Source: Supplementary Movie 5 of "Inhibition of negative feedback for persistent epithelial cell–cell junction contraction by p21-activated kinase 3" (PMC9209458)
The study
The authors film the A8a epithelium of living male Drosophila pupae, a sheet of cells that moves and exchanges neighbours while the male genitalia rotate (about 24 to 36 h after puparium formation). They compare control cells with cells depleted of Pak3 by RNAi, looking at junctions, actin, myosin II and E-cadherin.

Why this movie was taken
It is the control, a magnified view of junctions in A8a cells without Pak3 RNAi. E-cadherin, a central adherens-junction component, is tagged with GFP at its own gene (knock-in) and is the marker shown; the display is inverted, so darker means more signal. The cells also carry a nuclear H2B::ECFP marker, which is not the channel described here. Single panel; confocal maximum projection at the level of the adherens junctions. The printed clock runs from 00:00 to 16:30, read as min:s, which over 100 frames is about 10 s per frame. Scale bar 3 µm.

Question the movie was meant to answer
How is E-cadherin distributed at the cell–cell junctions of control cells, and does this change over minutes?

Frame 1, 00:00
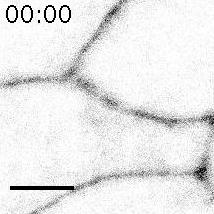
These A8a cells form one adhesive sheet, held together just below their apical surface by adherens junctions. E-cadherin from neighbouring cells binds across the gap, and its cytoplasmic tail connects through β- and α-catenin to cortical actin, which myosin II pulls on. In other epithelia, E-cadherin at such contacts is clustered and constantly renewed by diffusion, endocytosis and recycling, so that junctions hold tension yet can shorten, lengthen and swap partners. A8a cells need both properties as the genitalia rotate. This control shows how steadily E-cadherin is kept along a contact when Pak3 is present, as the baseline for its depletion.

At the start the junctions are intact: E-cadherin-GFP runs along each border as a nearly unbroken, mildly uneven band, with denser stretches probably reflecting clusters and no clear gaps. It is most concentrated at a vertex at the end of the central cell, where several membranes converge and projection may add to the signal; the vertex at that cell's other side is less enriched. The short contact between the two end vertices is fainter than the long borders. The long borders curve gently, which suggests unequal pressure or tension between neighbours, although one frame cannot measure either. Little E-cadherin is visible away from the borders, apart from a diffuse haze inside the central cell, possibly an intracellular or out-of-focus pool.

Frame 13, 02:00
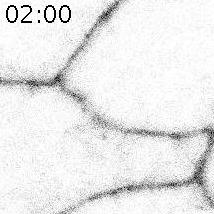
The junctions stay continuous while their shape and E-cadherin distribution are adjusted within two minutes. The dense E-cadherin stretch on the central cell's upper border persists throughout, at roughly the same distance from the nearby end vertex while the membrane shifts. That favours a lasting cluster, probably held by cortical actin, over random flicker.

E-cadherin is less stable at the strongly enriched end vertex: its compact concentration loosens over the first minute, and by 02:00 signal runs along the short contact, which is no longer fainter than the long borders. Lateral redistribution or local delivery could do this, but a change in junction tilt or focus could too. The short contact also shortens by roughly a tenth, though its upper end lies at the edge of view, so packing may add a little to its density. No neighbour exchange is visible.

At the opposite end of the upper border, the vertex shifts away by about 00:40, stretching the border by about a tenth; one adjoining border straightens and the upper border becomes kinked. This suggests unevenly distributed tension, probably from local actomyosin pulling and tissue movement. The haze inside the central cell persists near the kink, its origin still unresolved.

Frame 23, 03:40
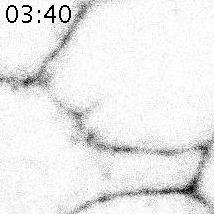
The short contact shortens and then recovers, while E-cadherin re-concentrates at the central cell's strongly enriched end vertex. Between 02:00 and 03:00 the contact's ends come closer by about a quarter, from 2.3 to 1.7 µm; by 03:40 it is back to about 2 µm. From about 02:40 the vertex darkens into a compact patch while the middle of the contact fades again. The earlier loosening was therefore reversible, consistent with E-cadherin moving between vertex and contact, as adherens-junction proteins do along contacts of the fly amnioserosa (PMC3817131), although changing tilt or focus could contribute. Shortening reversed far from collapse, so the neighbours are not exchanging.

The upper border is stretched by about a tenth end to end as the cells drift. It keeps two dense E-cadherin stretches, supporting lasting clusters, although the weaker signal between them becomes more obvious.

The same border buckles near the opposite vertex: from about 03:10 its kink sharpens and a faint E-cadherin spur extends into the cell above. Actomyosin probably pulls locally on attached clusters here, but a folded or tilted junction would look similar; myosin is not shown. Between kink and vertex E-cadherin becomes sparse, and the vertex itself turns diffuse, perhaps through stretching, removal or defocus. The weak signal still joining them argues against the contact having opened.

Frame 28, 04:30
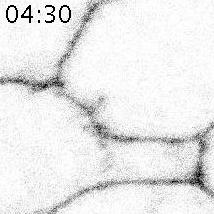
The stretched, buckled end of the upper border recovers without the contact opening, as the border's two end vertices come closer by about a seventh. E-cadherin fills back in between kink and vertex, the bend eases as this segment shortens, and the vertex itself regains a compact E-cadherin patch by about 04:00. The earlier sparseness was therefore temporary, from thinning of the E-cadherin along a stretched membrane or from tilt out of focus, rather than lasting loss of adhesion. Partial relaxation of a pull along the border would fit, though myosin is not shown.

The spur does not retract with the kink. It becomes shorter and better defined, with a small denser tip, so it is probably a membrane fold or a tubule still attached to the junction; no vesicle is seen to detach. Faint signal now also trails from the border into the central cell, its origin still unclear.

The two dense stretches on the upper border persist. At the enriched end vertex, E-cadherin again spreads a little way up the short contact, which keeps its length, so neighbours stay the same.

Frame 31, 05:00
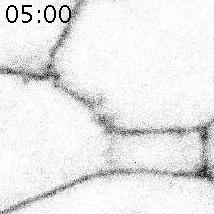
The spur into the upper cell is lost as a distinct structure. Its E-cadherin remains sharp until 04:40, then blurs, leaving a short haze against the border by 05:00. With no detached vesicle seen, a membrane fold flattening back or leaving the focal plane is likelier than endocytosis. The segment between kink and vertex lengthens slightly again, and E-cadherin is sparse beside the kink, a weak spot that fluctuates without the contact visibly opening.

The faint trail noted earlier now spans to the lower border, and both long borders bend where it meets them. It may be a tensed fold, or a weak E-cadherin contact; because the haze lies mostly on one side of it, what I called one central cell may be two, which these frames cannot settle.

On the short contact, E-cadherin grows denser at the upper vertex and remains high at the enriched lower one, while the middle stays paler. The contact does not shorten, and the two dense stretches persist, again supporting locally anchored clusters.

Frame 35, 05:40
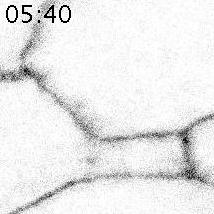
The buckled segment of the upper border is pulled straighter and longer, yet it holds together. As it extends by roughly a fifth between kink and far vertex, its small step smooths out and E-cadherin fills the weak spot beside the kink, while the far vertex gains a compact patch. Thinning by stretch alone therefore does not explain the earlier weak spot; local folding or tilt, with some E-cadherin redistribution, fits better. The blurred haze left by the spur stays broad on the upper cell's side, probably a tilted membrane.

The faint link to the lower border becomes patchier, leaving a small E-cadherin spot by 05:40. A fold or weak contact remains possible, and the one-or-two-cell question stays open.

The short contact tilts without clearly shortening, so no neighbour exchange is under way. E-cadherin tightens at its upper vertex while the enriched lower one becomes more diffuse, again a shift within an intact contact, or a focus change. The upper border's dense stretches persist, less sharply separated.

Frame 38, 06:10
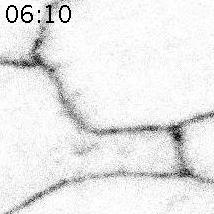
The buckled end of the upper border goes slack again, so the straightening was temporary. Between kink and far vertex, the span shortens by roughly a tenth as that vertex moves back toward the central cell. By 06:10 the membrane is gently S-shaped and the sharp kink has rounded. A drop in tension along this segment, or sideways push from neighbouring cells, would produce this; myosin is not shown. E-cadherin stays continuous through the bend. At the far vertex, the pale join to the upward-running border fills in, and E-cadherin becomes denser along the adjoining contacts, by redistribution or by a flatter, better-focused junction.

The faint link shrinks to a short oblique streak touching neither long border clearly. This weakens my suggestion of a contact dividing two cells and favours a membrane fold or internal E-cadherin pool, though defocus remains possible.

The short contact tilts further and lengthens slightly, by under a tenth, so neighbours are kept; E-cadherin concentrates at its upper vertex and just below it.

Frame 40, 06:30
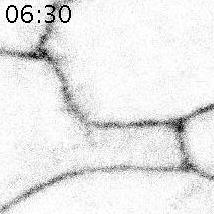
The kink in the upper border is pulled back slightly toward the far vertex, coinciding with a faint E-cadherin link attached at that bend. Between kink and far vertex the span shortens by only about 5%, while the stretch from kink to the enriched end lengthens by a few per cent. The border's total length barely changes, so the bend probably shifts along an intact contact, rather than one part contracting strongly.

The oblique streak breaks up by 06:20, and by 06:30 a faint line runs from the kink into the central cell, fading before the lower border. Haze is prominent on its short-contact side. My reading that a dividing contact had become unlikely was therefore premature: a weak or tilted contact pulling on the kink is again plausible, as is a tensed fold.

E-cadherin on the short contact narrows and its upper patch settles back onto the vertex, perhaps because the junction stands more upright. Its length is nearly unchanged, so no exchange is under way. The border's dense stretches persist.

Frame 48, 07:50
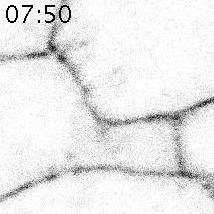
The short contact lengthens clearly, by nearly a quarter (about 2.2 to 2.7 µm): fastest until about 07:10, then more slowly. Its two end vertices move apart while its E-cadherin becomes paler and broader and the compact patch at the upper vertex loosens. E-cadherin density along the contact falls by about a quarter, nearly matching the gain in length, as expected if existing clusters are diluted by stretch, with tilt possibly contributing; lengthening is also opposite to the shrinkage needed to start a neighbour exchange here.

The upper border slackens into a deep bend until 07:20, then its far part straightens abruptly by 07:50, consistent with returning tension. The segment from kink to short contact shortens by roughly a fifth, yet both dense stretches persist, closer together.

In the upper cell, the broad haze separates from the border and leaves a small, faint streak, perhaps internalised E-cadherin or a membrane fold. Another short spur extends from the far vertex.

The lower border bends where faint spots lead from the kink, with haze largely on the short-contact side. This strengthens the weak-contact, two-cell reading without proving it.

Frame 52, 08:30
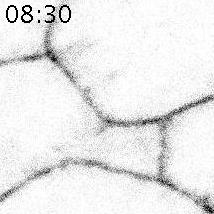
The upper border contracts between the kink and the short contact while its E-cadherin stays on the membrane. This segment shortens by about a fifth, fairly steadily, as the short contact is carried toward the kink. The two dense stretches persist, with a darker, more even band between them, as expected if existing clusters are packed closer rather than removed. Actomyosin along this border, or squeezing by neighbours, could drive it; myosin is not shown.

The short contact keeps its gained length, even extending slightly, and stays pale with no compact patch at its upper vertex. The cell is therefore narrowing along one axis, and no neighbour exchange is under way.

The far segment holds its length but straightens, and E-cadherin at the far vertex closes from two patches into one, consistent with sustained tension.

A short E-cadherin stub now projects below the kink, with faint spots leading toward the sharpening bend in the lower border. That again favours a weak or tilted contact there, without proving it. The streak in the upper cell barely moves, giving no sign of active vesicle transport.

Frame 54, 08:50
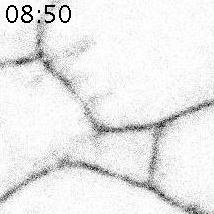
The contraction between kink and short contact stops: this segment keeps its length or relengthens slightly, and E-cadherin stays continuous along it. The short contact tilts and its E-cadherin sharpens into a narrower line, with signal returning at the upper vertex, but its length is kept, so the neighbours still do not exchange.

The kink and the bend in the lower border instead come closer by roughly a tenth. E-cadherin gathers in a small peak on the lower bend, pointing inward, with haze between the two. A weak or tilted contact drawing the borders together would fit, but squeezing by neighbours could do the same.

In the upper cell, a thin E-cadherin thread joins the isolated streak to the far segment by 08:40, where the membrane is slightly bent and pale. That makes my suggestion of internalised E-cadherin less likely and favours an attached fold or tubule. The far segment is no longer straight, so its tension was probably not simply sustained.

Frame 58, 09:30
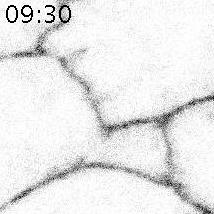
The cells shear past one another while their contacts hold. The lower border slides along its length: its inward E-cadherin peak and the short contact's lower end move together, keeping their spacing, while the upper border shifts much less. The short contact therefore swings through upright to the opposite tilt without clearly changing length, and no neighbour exchange begins. By 09:30 E-cadherin is denser at both its vertices than in its middle. The kink and lower peak come closer mainly through this sliding, so my suggestion of a contact drawing the borders together needs less emphasis; a stub persists below the kink.

The far segment lengthens by about 6%, and from 09:10 its E-cadherin thins beside the far vertex, leaving a pale, bent join. Stretch or local tilt could explain this; weak remaining signal gives no proof of opening. The upper cell's spur near that vertex sharpens and meets the border beside the pale join, favouring an attached membrane fold, perhaps under tension, over a free vesicle.

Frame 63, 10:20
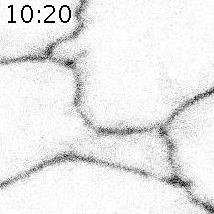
The far segment of the upper border goes slack and buckles while staying closed. Its ends come closer by roughly a tenth, but the membrane loses much less length, folding from about 10:00 into a two-cornered step and rounding the old kink. Lower tension or a push from neighbours would fit. E-cadherin refills the pale join, so that gap was no lasting loss of adhesion, and gathers into a compact patch at the new corner where the spur attaches, further supporting a membrane fold.

The short contact shortens by about 15%, mostly after 09:50, as its upper vertex moves down. E-cadherin condenses at its lower vertex, by packing or a flatter junction. It remains far from collapse, so neighbours are kept.

The lower border's inward peak flattens and its bend moves away from the short contact; E-cadherin thins between them, probably through stretch. Haze still fills the short-contact side between bend and kink, keeping a tilted, weak contact plausible.

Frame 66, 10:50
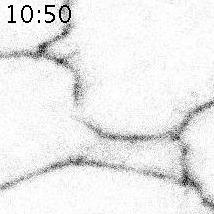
The upper border is stretched from both ends, and its E-cadherin thins out at the old kink. The border's two vertices separate by roughly a sixth, the step beside the spur rounds off, and the membrane at the kink pales steadily from 10:30, leaving almost no signal there by 10:50. Tension focused on a weak spot, diluting or displacing E-cadherin, would explain this; strong local tilt would too. Earlier weak spots refilled, so this does not prove adhesion has opened. The two sides no longer line up: the lower strand points past the other into the central cell, as a pull there, or a tilted contact joining at the kink, could produce.

The short contact loses about another sixth of its length as its upper vertex continues to approach the lower one. A dense E-cadherin patch stands apart below the upper vertex at 10:30 and persists, suggesting a cluster within the contact. This shortening now continues across two intervals, but the contact remains long and the neighbours are kept.

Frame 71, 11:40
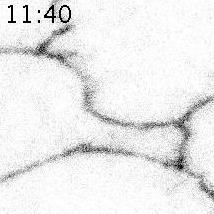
The upper border restores its E-cadherin at the kink, so this near-complete weak spot was again no lasting loss of adhesion. Signal bridges the kink by about 11:10, within some twenty seconds, and the two misaligned strands form one smooth bend by 11:30. The border's end vertices stay almost equally far apart, so refilling did not need the stretch to be relieved. Dilution by stretch alone, which I favoured, is therefore less likely than a transient local fold or tilt, or clusters sliding along the membrane. E-cadherin instead becomes paler and more diffuse between the spur's corner and the kink.

Both long borders shorten by roughly a tenth on the short-contact side, and kink and lower bend come closer by about a fifth: this end of the cell is being compacted, by actomyosin or neighbours' pressure.

The short contact shortens more slowly, by roughly a tenth end to end, partly because it bows outward near its upper vertex, where its separate cluster merges into continuous signal. E-cadherin tightens at the lower vertex. Neighbours are kept.

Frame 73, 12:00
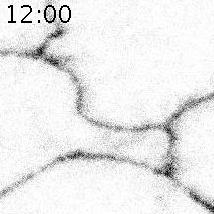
The short-contact end of the cell keeps being compacted, but E-cadherin stays on the borders. The short contact is carried toward the far vertex, which barely moves, so the upper border's end vertices come about 6% closer in 20 s, a continuation of the earlier trend. Both long borders shorten slightly on that side. The kink and lower bend, however, separate a little, so the narrowing between them has paused. Pulling by actomyosin or pressure from neighbours would still fit.

E-cadherin refills the pale stretch between the spur's corner and the kink as a narrower, continuous band, while the spur becomes shorter and blurred. Another temporary fold or tilt is likelier than lost adhesion. The border rising from the far vertex also shortens and bends, with a denser patch at its corner.

At the short contact's lower vertex, E-cadherin spreads into a broad wedge, and the border beyond it thins, through redistribution, stretch or tilt. The contact keeps its length, so neighbours are kept.

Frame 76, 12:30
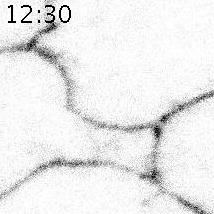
The compaction of the short-contact end stops and the cell's waist reopens. The upper border's end vertices keep their separation, while kink and lower bend move apart by about a third at a steady rate, reversing the earlier narrowing. Easing of neighbour pressure or of an actomyosin pull across the waist would fit. Any weak contact there is not holding the borders together, although haze still lies between them.

The short contact pulls straight. Its outward bow near the upper vertex is lost and its ends separate by roughly a tenth, partly by unbending and partly by real lengthening, so neighbours are kept. E-cadherin gathers just below the upper vertex by 12:10 and stays there, while the lower wedge narrows and the middle thins. This probably reflects clusters regrouping toward the ends, or a more upright junction.

The lower border pales beside the lower vertex, perhaps through stretch or tilt. Beyond that vertex, a faint strand links the border to a spot already present in the cell below, so the spot is probably an attached fold rather than a free vesicle.

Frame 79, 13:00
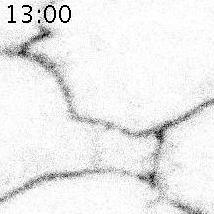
The haze across the central cell's waist sharpens into a faint E-cadherin line by 12:50, running between the upper border, to the short-contact side of the kink, and the lower border. The waist widens by about a quarter at the line, so the structure lengthens rather than drawing the borders together. The lower border's old corner flattens, leaving its gentle crest near the line's foot. This strengthens the two-cell reading: probably a weak or tilted contact, though a fold is not excluded.

The far segment is pulled about 8% longer as the far vertex moves away. The kink sharpens and the membrane beyond it straightens, then sags just before the short contact, suggesting uneven tension. E-cadherin pales briefly at that sag without a clear opening.

The short contact shortens by roughly a tenth as its upper vertex descends; its lower half is broad and hazy, probably tilted. Both vertices stay enriched and neighbours are kept. Beyond the lower vertex, E-cadherin thins where the strand attaches, perhaps because that fold distorts the border.

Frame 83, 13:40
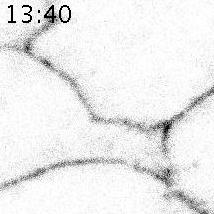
The upper border's kink travels along an intact contact toward the short contact, quickly until 13:10, then slowly. Kink to far vertex lengthens by about a fifth and straightens, while kink to short contact shortens by a similar fraction, yet the border's ends stay equally far apart. Pull from the far side, or shear between cells, would shift the bend this way without net contraction. The sag beside the short contact sharpens, then eases by 13:40.

The waist narrows again as the lower border rises. A peak at the faint line's foot sharpens until 13:30, then rounds off as the line breaks into haze and a spot. This fits a tensed weak contact or fold letting go, but defocus could hide it; one or two cells stays unresolved.

The short contact regains length, a little under 10%, so neighbours are kept. E-cadherin condenses in its upper half and almost disappears just above the broadened lower vertex, through stretch, regrouping or tilt; earlier weak spots refilled, so opening is unproven. Beyond that vertex, E-cadherin partly refills the border as the attached strand shortens.

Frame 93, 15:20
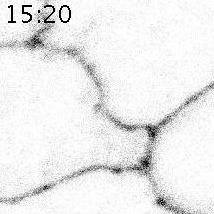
The short contact contracts, then stops with its E-cadherin restored. Its ends come closer by roughly a quarter, almost entirely by 14:40, mainly as the lower vertex rises; the length then roughly holds while the contact tilts. The near-empty stretch refills by 14:10, within half a minute, so that gap was not a lasting opening. E-cadherin density along the contact nearly doubles by 14:40, more than packing of existing clusters into the shorter membrane would give, so a more upright, better-focused junction or added E-cadherin probably contributes. By 15:20 both vertices are compact and the middle paler. An actomyosin pulse could drive this; shrinkage stalls well before collapse, so neighbours are kept.

The border beyond the lower vertex also rejoins, and its ragged strand condenses into one dense patch, consistent with a fold being absorbed.

The upper border's ends stay apart until about 15:00, then approach by about a tenth in 20 s as the far vertex moves in, and a new corner forms beside that vertex. E-cadherin pales between them from 14:30 but never vanishes, through tilt or redistribution. The waist widens at the kink by about a third. Only haze spans it, on the short-contact side, so one or two cells remains unresolved.

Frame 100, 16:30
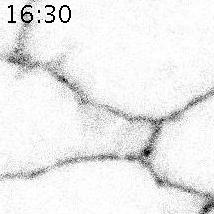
The upper border first slackens, then is drawn straighter while its E-cadherin stays joined. Its ends come closer by nearly a tenth by about 15:40, when the strands on either side of the kink lie out of line and E-cadherin between them is sparse; from 16:00 they separate again by about 15% and the bend flattens. The kink shifts toward the far vertex: over the interval the segment from kink to short contact lengthens by nearly a third, while the other part shortens by about a tenth. The misaligned strands merge by about 16:10, further evidence of a local fold or tilt. Tissue shear or returning tension could drive this. A faint spur re-emerges where the border bends near the far vertex, whose own E-cadherin becomes diffuse.

The short contact tilts but keeps its length. E-cadherin loosens at its upper vertex and remains compact below. Beyond the lower vertex, the border shortens by about a fifth and its dense patch spreads. Haze still occupies the short-contact side of the waist, so one or two cells stays unresolved.

Over the whole movie, E-cadherin is broadly maintained along the contacts but continually redistributes locally over tens of seconds to minutes. Weak spots recur and mostly refill, and no neighbour exchange is seen. Comparison with Pak3-depleted cells is needed to assign this maintenance to Pak3.

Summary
A8a cells stay bound as a sheet because E-cadherin joins neighbours at adherens junctions. Catenins link it to actin, on which myosin II pulls. Earlier work found that A8a cells keep these junctions while repeatedly remodelling them and exchanging neighbours during genital rotation (PMC4682055). The contacts here kept their E-cadherin while bending, sliding, shortening and lengthening. At 00:00 they formed nearly continuous, uneven bands, densest at one vertex. The short contact shortened to about 1.7 µm by 03:00 and partly recovered. By 05:40 the upper border's far part, buckled at about 03:30, had been drawn straighter. The short contact lengthened from about 06:00 to 08:10, then swung over as the cells sheared past one another. From 10:50 to 12:00 its end of the cell was compacted, and it contracted again from 13:40 to 14:40. Pale spots at the kink (10:50) and on the short contact (13:40) refilled within about half a minute. By 16:30 the upper border was straighter again. Actomyosin pulses, neighbours' pressure and tissue shear could all drive this; neither myosin nor force was shown. Neighbours were kept throughout.

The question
In these control cells E-cadherin lies along whole contacts as uneven, mostly continuous bands, often denser at vertices (00:00, 12:00, 15:20), with little inside the cells apart from haze and faint spurs. Over minutes the overall amount is stable but local density is not: mean density along the upper border varied by only about 8% (standard deviation), while the enriched vertex loosened and re-formed and dense stretches persisted, packed closer or shifted. Near-gaps at 10:50 and 13:40 were temporary.

The movie answers clearly that junctional E-cadherin is kept while its fine distribution changes. It answers only partly how, because tilt or focus in a projection can mimic redistribution. It gives no turnover rate and, alone, nothing about Pak3's role.

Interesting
1. The short contact fluctuates in length: about 2.6 µm at the start, 1.7 at 03:00, 3.0 at 08:10 to 09:50, 1.9 at 11:40, 2.4 at 13:30, and 1.7 at the end. My interval-by-interval notes did not bring this out. It ends no shorter than at 03:00, so reversible fluctuation fits better than ratcheted shrinkage; in the fly notum such fluctuations, when they pass through zero, trigger neighbour exchange (PMC5703647). Confidence: high for the changes, moderate for the reading. Test: film longer with myosin II and ablate the contact.

2. E-cadherin density in the middle of the short contact is lower when it is longer (rank correlation about −0.8), as if a nearly fixed pool were diluted and packed. Exceptions are the shortening near 03:00, when density stayed low while the lower vertex filled, and 13:40 to 14:40, when density nearly doubled. Confidence: moderate, from one contact. Test: photobleach it while its length changes, with a membrane marker.

3. Faint E-cadherin spurs repeatedly project from the upper border's far part (03:40, 08:50, 16:30), often near bends or pale spots. Similar spurs appear in the paper's Pak3-RNAi movie, so they are not peculiar to either condition. Folds storing slack membrane seem likelier than endocytosis, with moderate confidence. Test: image a membrane marker and endosomal Rab5 in fast z-stacks.

4. Haze persists between waist and short contact throughout, two to three times the level in neighbouring cells for most of the movie, occasionally with a faint line across the waist. A tilted, weak contact might separate a second cell, but that compartment (about 2 by 3 µm) would be far smaller than the roughly 10 µm cells in the wider control movie; a fold or out-of-focus pool in one cell is probably likelier. Confidence: low. Test: count H2B::ECFP nuclei beneath, with a membrane marker and z-stacks.

